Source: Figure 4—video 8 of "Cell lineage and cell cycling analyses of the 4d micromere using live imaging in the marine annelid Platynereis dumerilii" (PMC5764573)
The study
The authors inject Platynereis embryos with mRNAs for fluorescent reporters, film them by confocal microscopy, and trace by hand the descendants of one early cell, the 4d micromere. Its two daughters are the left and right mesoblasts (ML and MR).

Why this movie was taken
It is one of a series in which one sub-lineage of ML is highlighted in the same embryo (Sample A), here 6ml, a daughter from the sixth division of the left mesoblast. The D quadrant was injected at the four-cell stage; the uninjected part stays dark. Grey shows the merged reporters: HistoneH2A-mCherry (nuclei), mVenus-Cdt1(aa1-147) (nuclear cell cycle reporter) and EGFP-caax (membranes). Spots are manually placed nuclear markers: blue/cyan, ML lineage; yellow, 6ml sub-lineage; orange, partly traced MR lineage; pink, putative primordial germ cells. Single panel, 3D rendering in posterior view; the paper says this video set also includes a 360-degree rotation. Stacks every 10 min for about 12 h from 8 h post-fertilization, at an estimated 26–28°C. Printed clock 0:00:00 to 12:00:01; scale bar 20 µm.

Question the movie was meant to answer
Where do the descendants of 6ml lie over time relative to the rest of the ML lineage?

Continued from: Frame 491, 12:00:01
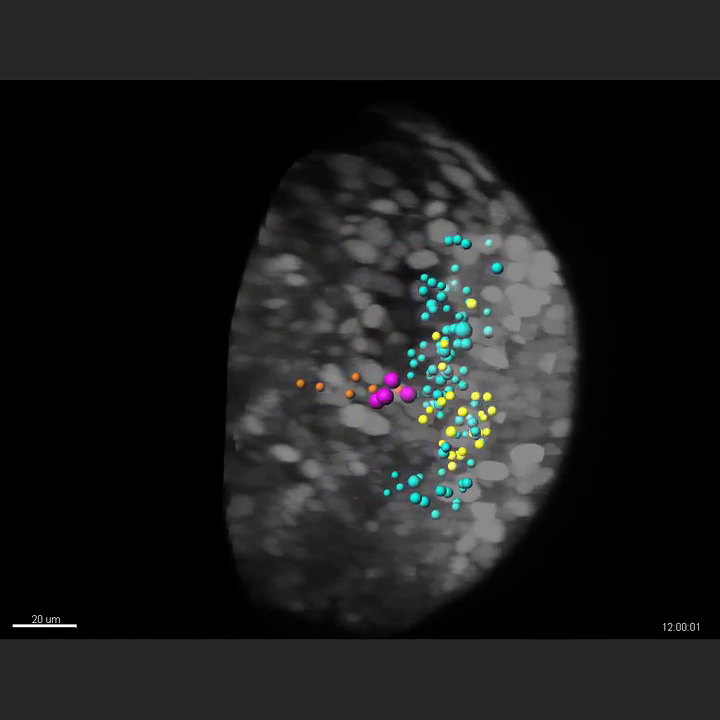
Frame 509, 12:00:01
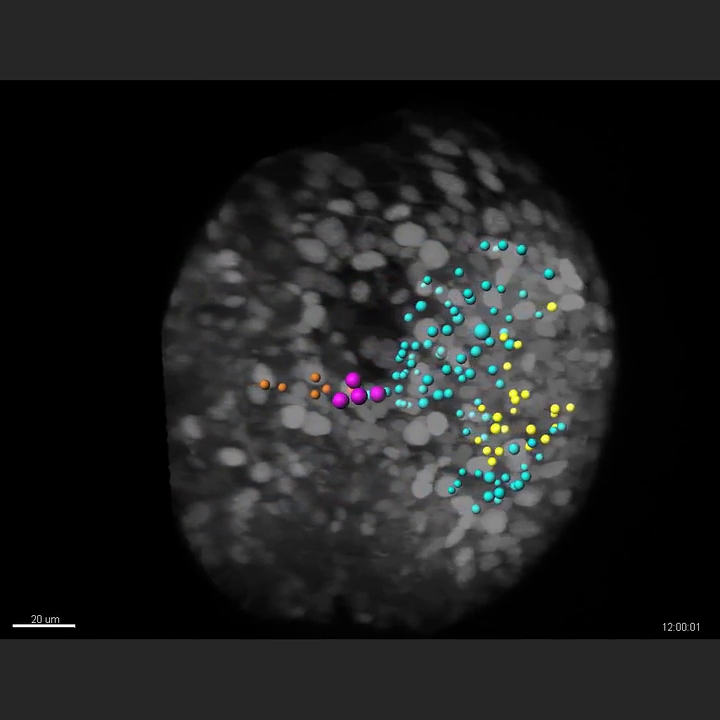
The embryo is still at 12:00:01 and only the viewpoint turns, but the left mesoblast lineage, nearly edge-on before, now opens into a sheet about 85 µm long and 55–60 µm wide. Together with the 20–25 µm edge-on width, this supports a thin, curved layer on the flank.

6ml's clone, together with 5ml's, swings farthest from the midline and becomes the sheet's lateral border, with 7ml's and 8ml's cells between it and the germline candidates. Its overlap with medial relatives was therefore mainly projection. A few relatives still lie among its outer cells, and its file of four follows the lateral margin.

One marked ML descendant remains clearly larger than its neighbours through the turn. It belongs to 7ml's clone, so it is not a surviving ML stem cell; the continuing ML line is the small 8ML group at the midline.

Medial ML cells border the dark pocket, probably uninjected or yolky tissue. The undivided candidates still separate ML from the six-cell MR row.

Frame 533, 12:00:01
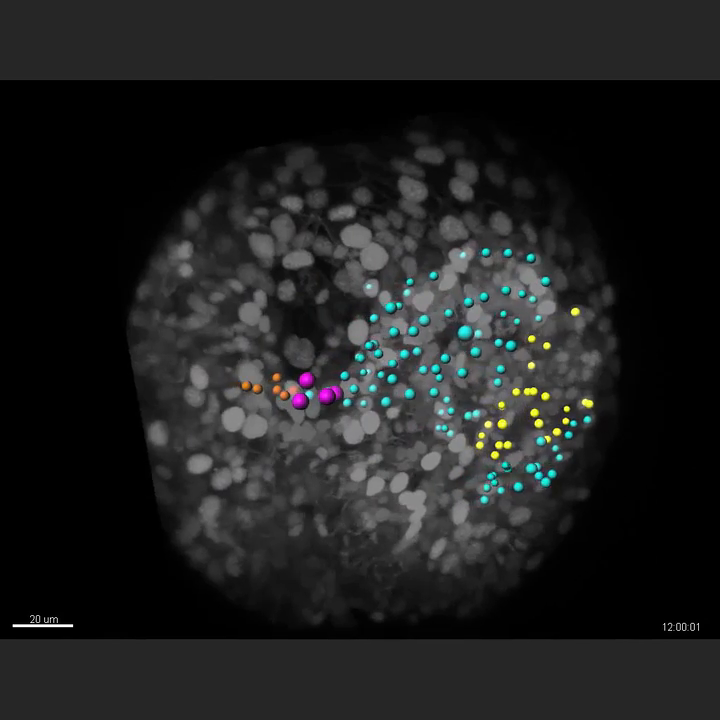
The embryo is still at 12:00:01 and only the viewpoint turns, but the left mesoblast lineage now opens more fully, to about 80 by 80 µm, against its edge-on width of 20–25 µm. It is therefore a thin, curved sheet, with loosely spaced cells over most of the flank.

6ml's clone forms the sheet's lateral part. Several 7ml cells that overlapped it medially slide away, leaving a gap, so they lie at another depth. Close apposition remains only along its outer, vegetal-looking border, where 5ml's cells run beside it. The patch opens into a loose ring, and its file of four still trails along the lateral side. Clonal neighbours have thus mostly stayed together, though fate is not shown.

A faint, speckled nucleus about 10 µm wide appears in or across the dark pocket. If it lies inside, the pocket may be labelled yolky tissue, perhaps a descendant of the macromere seen dividing near 2:14, weakly imaged through yolk rather than uninjected.

The germline candidates and an ML midline cell still sit between the ML sheet and the MR cells.

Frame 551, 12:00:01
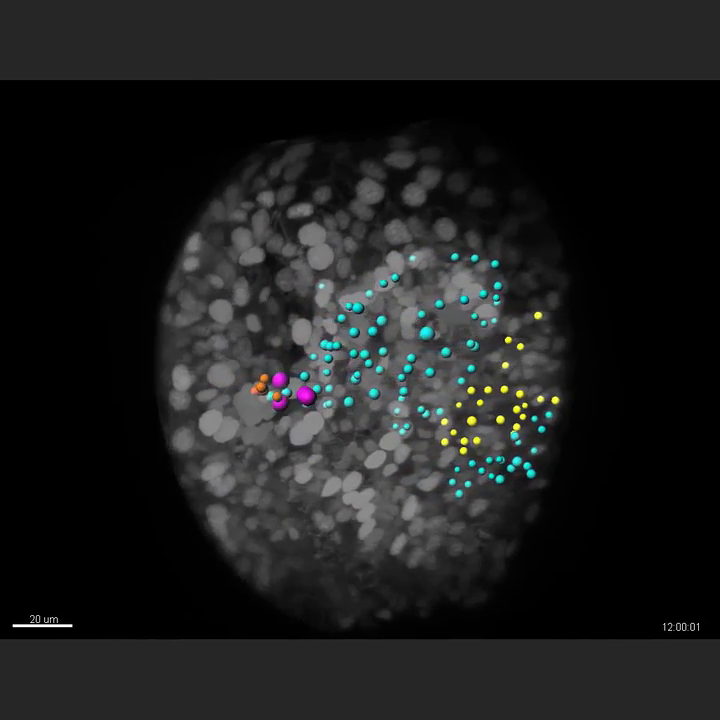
The embryo is still at 12:00:01 and only the viewpoint turns. The left mesoblast lineage opens slightly further, to about 85 by 80 µm, or nearly 100 µm wide counting the ML cells among the candidates, so it is now seen broad-face on.

From this angle the left and right lineages look very different. ML's descendants spread across the view, while the traced MR row foreshortens into a group under 10 µm wide that partly overlaps the germline candidates. MR's cells therefore run mostly along the line of sight here, as expected if the two lineages curve forward on opposite flanks. Two candidates also line up in depth, so three seem visible, but none is lost.

6ml's clone remains a loose lateral ring about 37 µm across, with its file of four beside it. 5ml's cells pull clear into a separate row along its vegetal-looking side, with only a few still beside its outer edge. 7ml's clone borders it medially and 8ml's lies beyond that, so the ML daughters' clones form neighbouring strips and 6ml's integrity holds.

The speckled nucleus disappears as the dark pocket narrows, leaving the pocket's identity unresolved.

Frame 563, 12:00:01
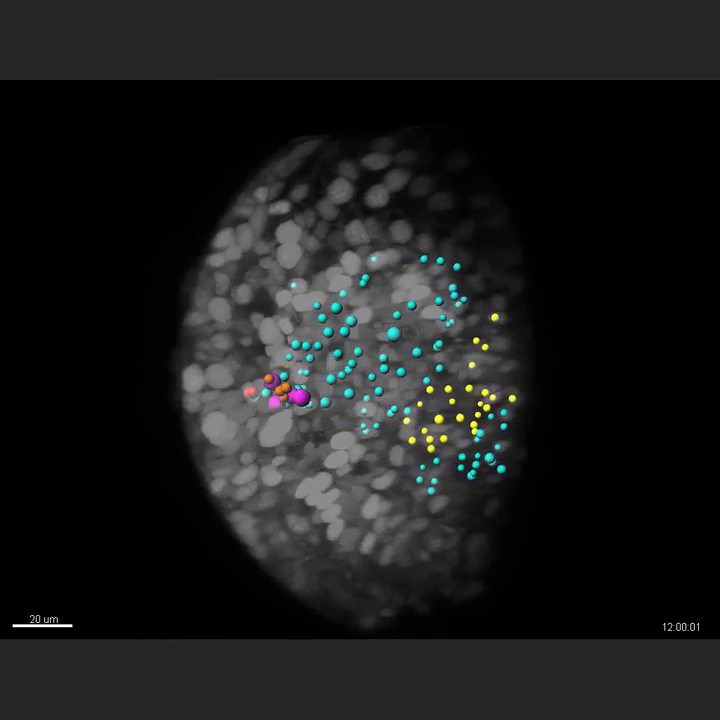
The embryo is still at 12:00:01 and only the viewpoint turns, so these shifts reflect depth. The left mesoblast lineage has passed its broad-face view: its sheet narrows from about 85 to 77 µm, and 6ml's cells swing toward the midline farther than the more medial ML cells do, as expected for a layer curving around the flank.

6ml's clone keeps the same loose ring and file of four. Its vegetal-looking relatives, 5ml's, separate into a small medial group and a larger lateral one, so their single row was partly projection. A few still overlap the clone's outer edge, where some real contact remains likely.

At the midline, several traced MR cells sweep across the germline candidates while one or two stay on the far side, so the right lineage has depth here too. A fourth candidate emerges beside its neighbour, confirming that it had only been hidden.

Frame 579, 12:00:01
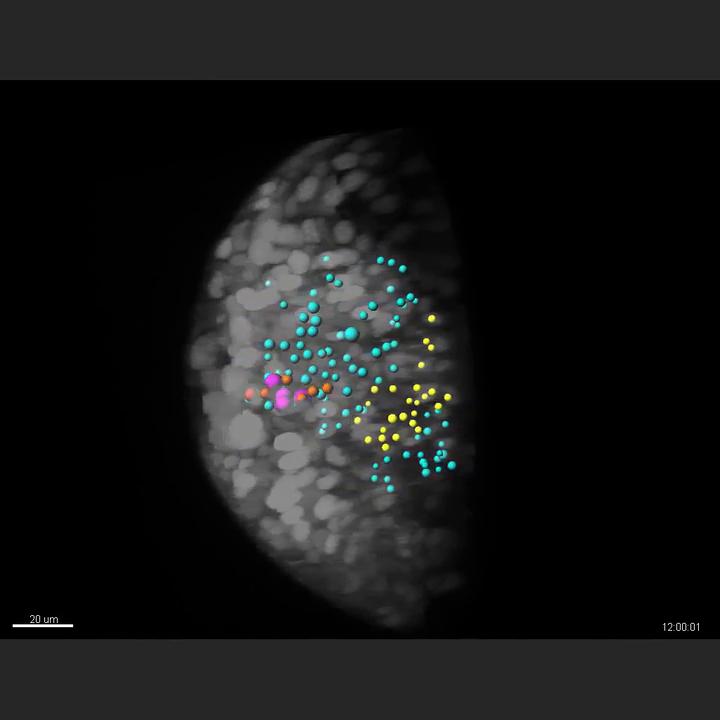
The embryo is still at 12:00:01 and only the viewpoint turns. The left mesoblast lineage foreshortens from about 77 to 62 µm across as its curved sheet swings back toward edge-on.

The right lineage opens instead: its tight MR group spreads into a row about 26 µm long, sweeping opposite to ML's flank cells and passing in front of ML's medial cells. All six traced MR cells stand apart. All four germline candidates remain distinct where the two lineages meet.

6ml's ring narrows to about 31 µm with its file of four intact. Closer overlap with its outer relatives is projection, not new mixing. Those cells lie within roughly 10 µm of the flat inner limit of the imaged volume, so some deeper descendants may be untraced.

A smaller ML cell emerges beside the one large ML descendant. Companion traces place the large cell in 7ml's clone and the smaller one outside it, probably in 8ml's, so they are not sisters; clone borders inside the sheet are close but not perfectly sharp.

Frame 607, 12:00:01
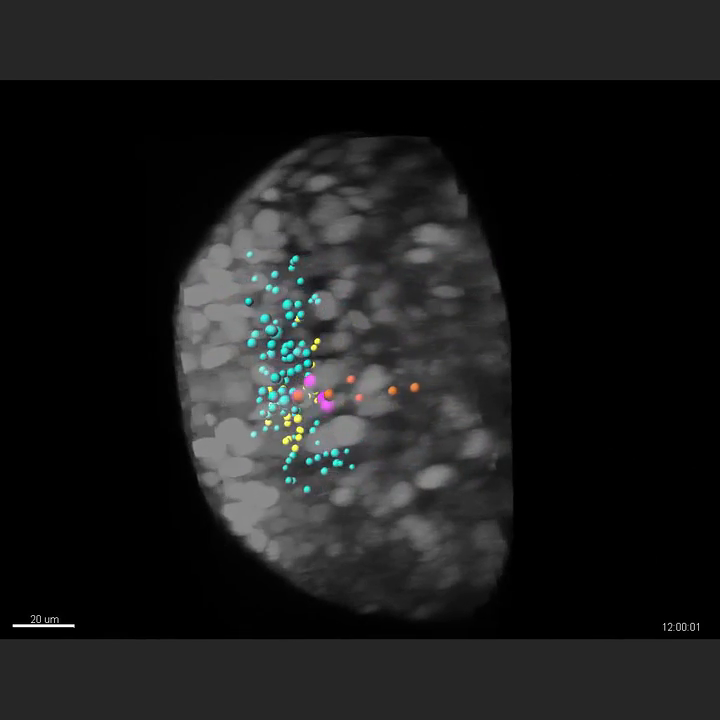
The embryo is still at 12:00:01 and only the viewpoint turns, so no cell divides or moves. The left mesoblast lineage collapses again from about 60 to mostly 20–25 µm across while staying nearly 80 µm long. This second edge-on view supports a thin mesodermal layer, lying some 20 µm beneath the large unmarked nuclei of the posterior face.

6ml's clone is edge-on too, so its apparent merging with ML relatives is projection. Most of 5ml's vegetal-looking cells stand beyond its end and bend away from the main band, so the sheet curls inward at that edge. Because the broad-face views showed the two clones adjoining, this bend does not mean they are apart.

The six traced MR cells open into a row about 38 µm long, pointing away from ML across the midline. Their small number reflects partial tracing; some unmarked nuclei nearby may be MR descendants. Germline candidates sit where the lineages meet, with two clearly visible and the others probably hidden in depth. The dark pocket reappears beside the ML band, its identity still unresolved.

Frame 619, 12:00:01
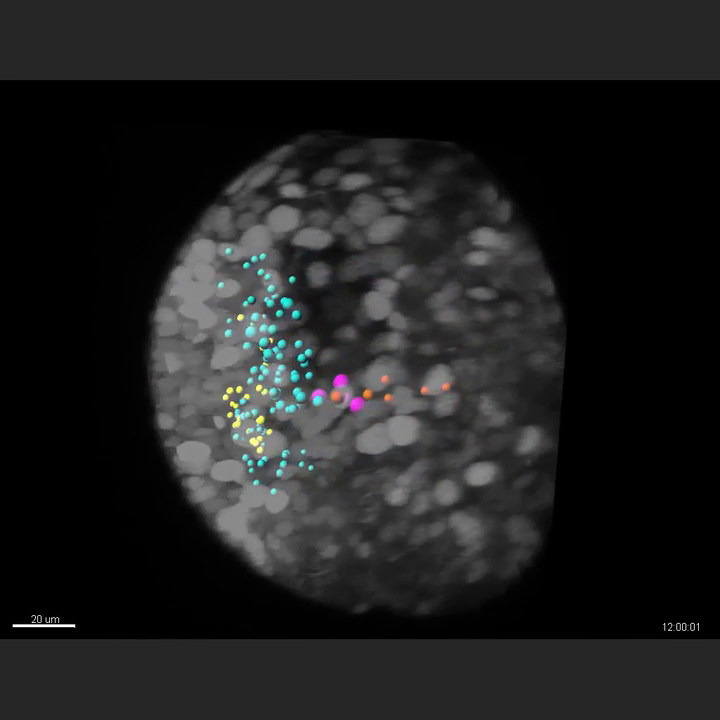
The embryo is still at 12:00:01 and only the viewpoint turns. The left mesoblast lineage is still essentially edge-on, its main band 20–25 µm across, about 30 µm in all, and nearly 80 µm long, but the order of cells across the band has reversed.

6ml's and 5ml's cells swing some 16 µm away from the midline, passing behind more medial ML relatives to emerge along the sheet's lateral border, while 8ml's barely shift. 6ml's apparent position beside the germline candidates was therefore projection. The main patch holds together, but its file of four is now partly hidden behind medial relatives. 5ml's group swings with 6ml, so it lies at a similar depth; it remains mostly beyond the end of the patch, with only a few cells overlapping 6ml.

The MR cell that had overlapped ML's band now sits among the candidates, with the other five extending away. All four candidates are visible again, so none was lost, and they still mark where left and right lineages meet. The dark pocket widens beside ML's medial cells, with dim nuclei in or behind it, but its identity remains unresolved.

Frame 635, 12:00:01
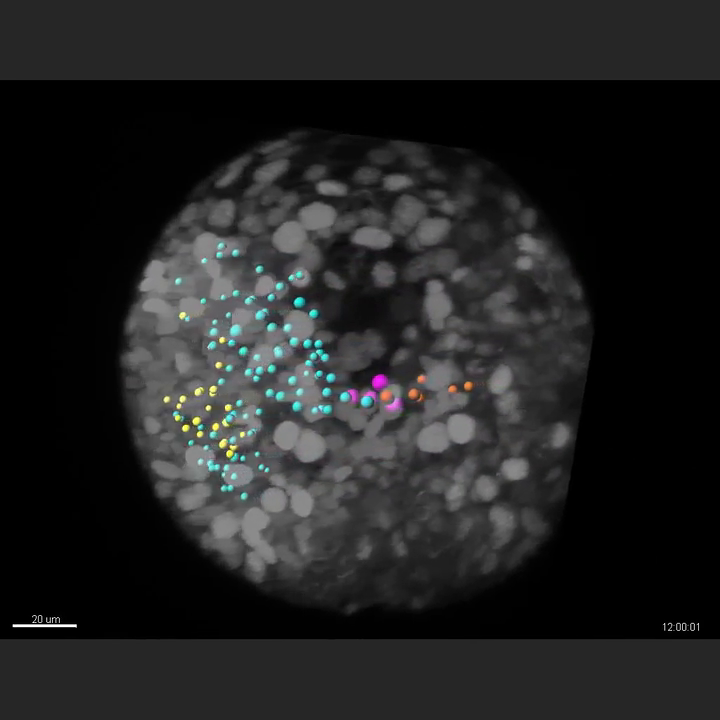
The embryo is still at 12:00:01 and only the viewpoint turns. The left mesoblast lineage opens from about 30 to 55 µm across while staying nearly 80 µm long, confirming a thin sheet curving around the flank. The turn is nearly complete: every clone is back almost where it lay in the first 12:00:01 view, as expected if only the viewpoint moved.

6ml's main patch swings outward with the sheet's lateral part and reads again as a loose ring about 25 µm across. Its file re-emerges from behind medial relatives, with at least three cells trailing along the lateral side. 5ml's vegetal-looking group swings with it and adjoins its end. The markers show nuclei, so contact itself stays unproven.

An ML midline cell, one of 8ML's, separates from a germline candidate it had overlapped and appears between two of them, supporting interspersion. All four candidates are distinct. The six-cell MR row foreshortens from about 35 to 26 µm, so it also runs in depth. Dim nuclei show more clearly in or behind the dark pocket, whose identity remains unresolved.

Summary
The left mesoblast, ML, builds left-sided mesoderm in two phases. It first acts like a stem cell, budding daughters while one large cell persists; 6ml appears by 1:52, lateral to its older sisters. At ML's eighth division, by 3:13, the larger product is the daughter 8ml, while 8ML, which continues the ML line, is a smaller midline cell that then divides rarely. Meanwhile, from 2:40, the daughters themselves divide, out of step: marked ML descendants rise from 13 at 3:51 to about 33 at 5:33, 80 at 9:30 and 110 at 12:00. Between 9:30 and 12:00 the compact band spreads into a broad sheet. Rotation at 12:00:01 shows a thin layer, about 85 by 80 µm face-on but mostly 20–25 µm edge-on, curving around the flank beneath large unmarked nuclei.

The four germline candidates never visibly divide, consistent with other work in which they took up no DNA-synthesis label after 8 h (PMC3348064). They gather between left and right lineages as neighbours rearrange, probably carried passively. Dividing, spreading mesoderm thus borders a small non-dividing group at the posterior midline.

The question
6ml's descendants stay lateral in the ML sheet, near where 6ml was born. They are the outermost ML cells in posterior view at every step to about 11 h, and in side view they and 5ml's lie farthest from the posterior face. By 12:00 about 25 cells form one patch, with four trailing in a file along the lateral margin. Companion traces of the same embryo show the neighbours: 5ml's clone along the vegetal-looking edge, 7ml's on the medial side, then 8ml's, then 8ML's at the midline. ML's later daughters thus form adjoining strips in birth order. Broad-face rotation views show this best; apparent mixing in posterior view is mostly projection, although clones overlap slightly at borders. The movie answers position clearly for this embryo, but not fate, reproducibility or the cause of movement.

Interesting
1. 6ml's clone lengthens from about 25 to over 40 µm between 9:30 and 12:00 while adding few cells, almost entirely because four cells leave in a file; the main patch stays about 20 µm long. These cells may migrate or be pulled by surrounding tissue. The separation is fairly certain, its cause unknown. Membrane imaging of protrusions, and ablation of the leading cell or its neighbours, could separate these.

2. ML's products expand very differently. By 12:00, 5ml's clone has about 20 cells, 6ml's 25, 7ml's and 8ml's about 30 each, but 8ML only five; 3ml and 4ml together show just four before their last traced cells disappear by 10:24. Cycle length may depend on birth order or position. Confidence is good for the ranking in this embryo, lower for 3ml and 4ml because tracing may simply have stopped. Per-cell Cdt1 traces in several embryos would test this.

3. The ML cells interspersed with the germline candidates are the slow-cycling 8ML descendants, not old midline daughters. They could found the mesodermal posterior growth zone, where germ cells later cluster (PMC3348064), form a supportive niche, or simply be carried there together. Proximity and identity are well supported; function is speculative. Following 8ML's cells to larval stages, and ablating them while tracking candidate number, position and germline gene expression, would test it.

